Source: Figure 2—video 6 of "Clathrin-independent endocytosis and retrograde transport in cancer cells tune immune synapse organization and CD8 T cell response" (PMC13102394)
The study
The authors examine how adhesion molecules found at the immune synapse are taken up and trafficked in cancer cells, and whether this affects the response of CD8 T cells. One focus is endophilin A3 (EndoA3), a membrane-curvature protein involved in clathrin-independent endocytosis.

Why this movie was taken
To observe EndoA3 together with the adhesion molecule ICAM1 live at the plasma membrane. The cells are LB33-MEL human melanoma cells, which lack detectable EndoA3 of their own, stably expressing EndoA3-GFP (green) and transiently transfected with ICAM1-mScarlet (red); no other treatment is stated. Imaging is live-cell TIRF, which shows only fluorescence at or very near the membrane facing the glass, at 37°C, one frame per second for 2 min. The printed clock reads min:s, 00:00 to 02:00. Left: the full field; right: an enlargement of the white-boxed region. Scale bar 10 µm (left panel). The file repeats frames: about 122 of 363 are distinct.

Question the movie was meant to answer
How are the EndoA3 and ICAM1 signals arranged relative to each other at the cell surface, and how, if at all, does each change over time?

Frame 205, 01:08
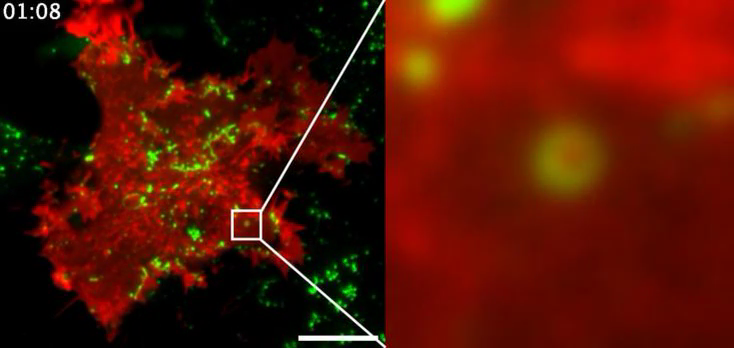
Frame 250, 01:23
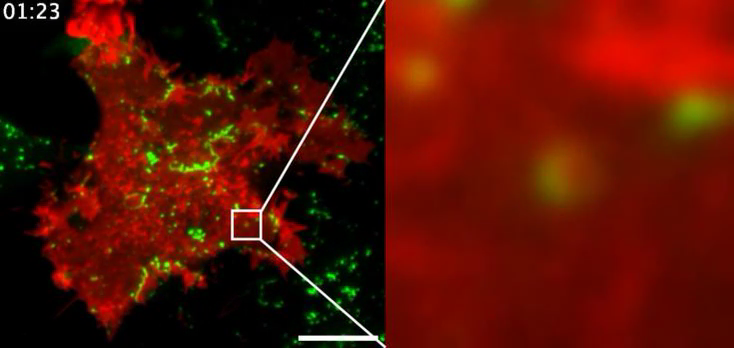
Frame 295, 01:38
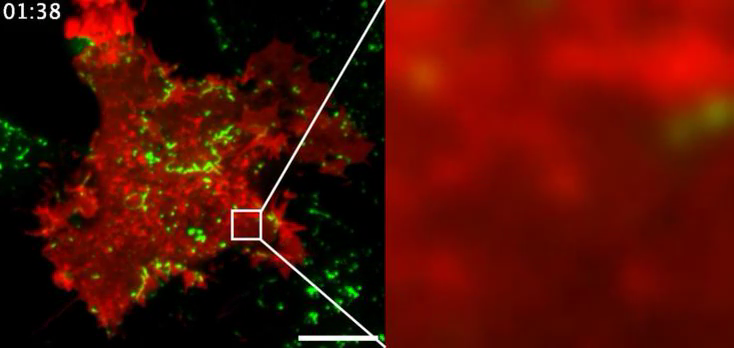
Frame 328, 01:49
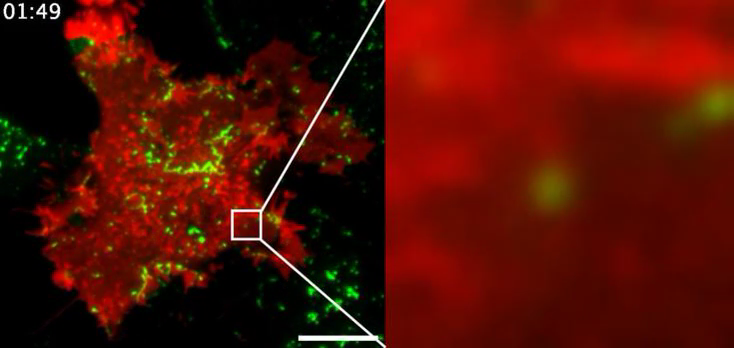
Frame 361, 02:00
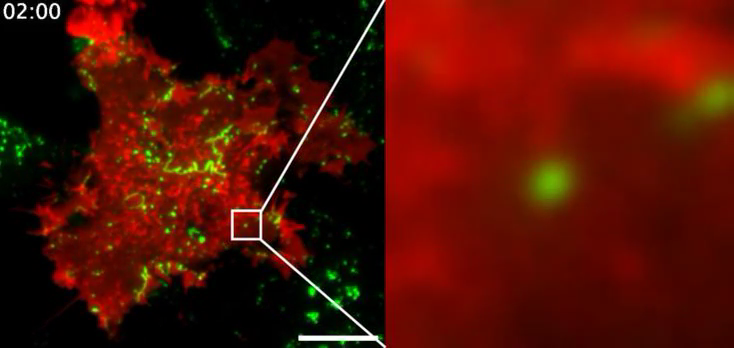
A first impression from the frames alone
The residual ICAM1 spot disappears in the same seconds as EndoA3 returns beside it. Seen: ICAM1 is still a clear spot at 01:42. EndoA3 then appears about 0.25 µm to one side from 01:43, and the ICAM1 excess is nearly gone by 01:49 while EndoA3 rises. Opposite changes argue against focus or membrane height as the only cause. Inference: a second burst of EndoA3 may help sever or pull in the remaining ICAM1 membrane, making uptake a two-stage process with an early gathering scaffold and a late brief one. EndoA3 could also displace ICAM1 sideways, or the timing could be chance.

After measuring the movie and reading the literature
ICAM1 spot fades as EndoA3 reappears beside it
At one spot on one melanoma cell, leftover ICAM1 starts to fade within about a second of the membrane-bending protein EndoA3 coming back next to it, but in both melanoma cells counted such coincidences were about as frequent as chance would give.

The test that the causal idea needs came out against it in both melanoma cells, and the decisive ones (dynamin or actin markers, EndoA3 mutants, depth, raw channels) cannot be run on these files.

What is seen, at 1 site in 1 cell, is real. An EndoA3 ring leaves and an ICAM1 spot stays at 38 ± 4 grey levels from 89 to 102 s. EndoA3 goes from 10 at 103 s to 47 at 104 s. ICAM1 falls to 24, then 13, then 9, with its best change point at 104 s. EndoA3 first appears about 0.28 µm away and moves to about 0.12-0.15 µm from where ICAM1 was. The paper's separate-channel stills show both end states. The loss starts with the return but takes 5-10 s to complete; a coarser detector dates it to about 115 s, and the left panel of this movie does not show it.

What is untested is cause. The spot is the end of an ICAM1 strand. Its tip and, later, its middle dim while the top does not brighten, which fits uptake, spreading or partial retraction. EndoA3 keeps brightening after ICAM1 is nearly gone.

I counted sites where ICAM1 outlasts EndoA3. Loss and return fall within 4 s at 16 of 442, 28 of 704 and, in HeLa, 5 of 162; shuffling within start-time bins gives 14.3, 22.9 and 2.5 (pooled p 0.065). Without those bins the excess looked larger, because sites followed for longer have more of both events. ICAM1 is lost within 10 s of a return at 10.3% and 9.7% of LB33-MEL sites against 10.9% and 11.7% of matched sites without return. The one HeLa cell differs: 13.0% of 46 against 2.8%. Order does not help either: EndoA3 comes no later than the loss in 22 of 49 close pairs. Six insets give 5 of 182, no excess. EndoA3 returns are ordinary: 31-36% re-use a place, against 16-20% for random placement.

Sensitivity is limited. Fifty planted coincidences among 1,179 onsets were found, 25 were not, so a rare mechanism is not excluded.

The nearest opened work describes endophilin patches that abort and re-form nearby before carriers bud. EndoA3 spots are known to be short-lived away from cargo clusters. What is left as new is one timed example with ICAM1.

My view: coincidence about 60%, EndoA3-assisted removal about 18%, lateral movement about 17%, the rest focus or codec. The interpretation that a second burst severs or pulls in ICAM1 is not supported as a rule in these cells and remains possible at single sites.

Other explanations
1. EndoA3-assisted removal of the last ICAM1 membrane (about 18%). For: same-second onset, convergence, no ICAM1 gain at the strand top, HeLa excess; endophilin-A2 cuts motor-pulled tubes seconds after addition in vitro. Against: no excess loss after return in 2 of 2 LB33-MEL cells; among the close pairs, EndoA3 comes no later than the loss in only 6 of 16, 14 of 28 and 2 of 5; EndoA3 keeps brightening to the end, 6-11 s after ICAM1 is nearly gone, while in the paper's puncta both vanish together.
2. Lateral displacement or strand retraction (about 17%). For: spot is a strand end and the residual elongates upward. Against: top does not gain.
3. Focus or height (about 4%). Opposite changes argue against one vertical movement; local bending that takes ICAM1 deeper would be rival 1.
4. Codec or bleaching (about 1%). The still figure shows the loss in its own channel; bleaching is not local and abrupt.

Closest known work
PMC7319585 (opened, passages; nearest): endophilin patches abort in 5-15 s and re-form nearby, and more endophilin joins at carrier formation. Same: repeated arrival near one place. Differs: FEME, not EndoA3 with ICAM1.
PMC13102394 (opened, source): same site, end states in stills; second arrival not discussed in passages read.
PMC7081352 (opened, passages): EndoA3 spots about 90% under 30 s, most over 50 s at CD166 clusters. Same protein and method; no cargo loss timed to a return.
PMC5576516 (opened, passages): endophilin-A2 scission of pulled tubes, in vitro.
PMC12457278 (opened, passages): review; PSTPIP1 precedes EndoA3 for L1CAM, ordered recruitment but not EndoA3 twice.
Left as new: one example of EndoA3 return at the second residual ICAM1 starts to fall.

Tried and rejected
Codec bleed: rejected for the net loss by the separate red panel. Simple focus change: rejected by opposite changes. Transfer to the strand top: not seen. General coupling: not found in LB33-MEL left panels at any of six correlated settings; HeLa p 0.02-0.07. Selected insets, uncorrected: video 7 4 v 1.0 (p 0.018), others p 0.06-0.48; the direct sequence test in the same insets gave no excess. First detector was too strict: 5 v 5.4, 6 v 5.4, HeLa 2 v 0.55 (p 0.08). Red rises on average at EndoA3 onsets, though colour bleed may add to that. Power: 50 planted among 1,179 onsets detected, 25 not. The left-panel test of a check did not recover the focal loss. Not possible here: dynamin or actin markers, mutants, axial depth, raw channels.

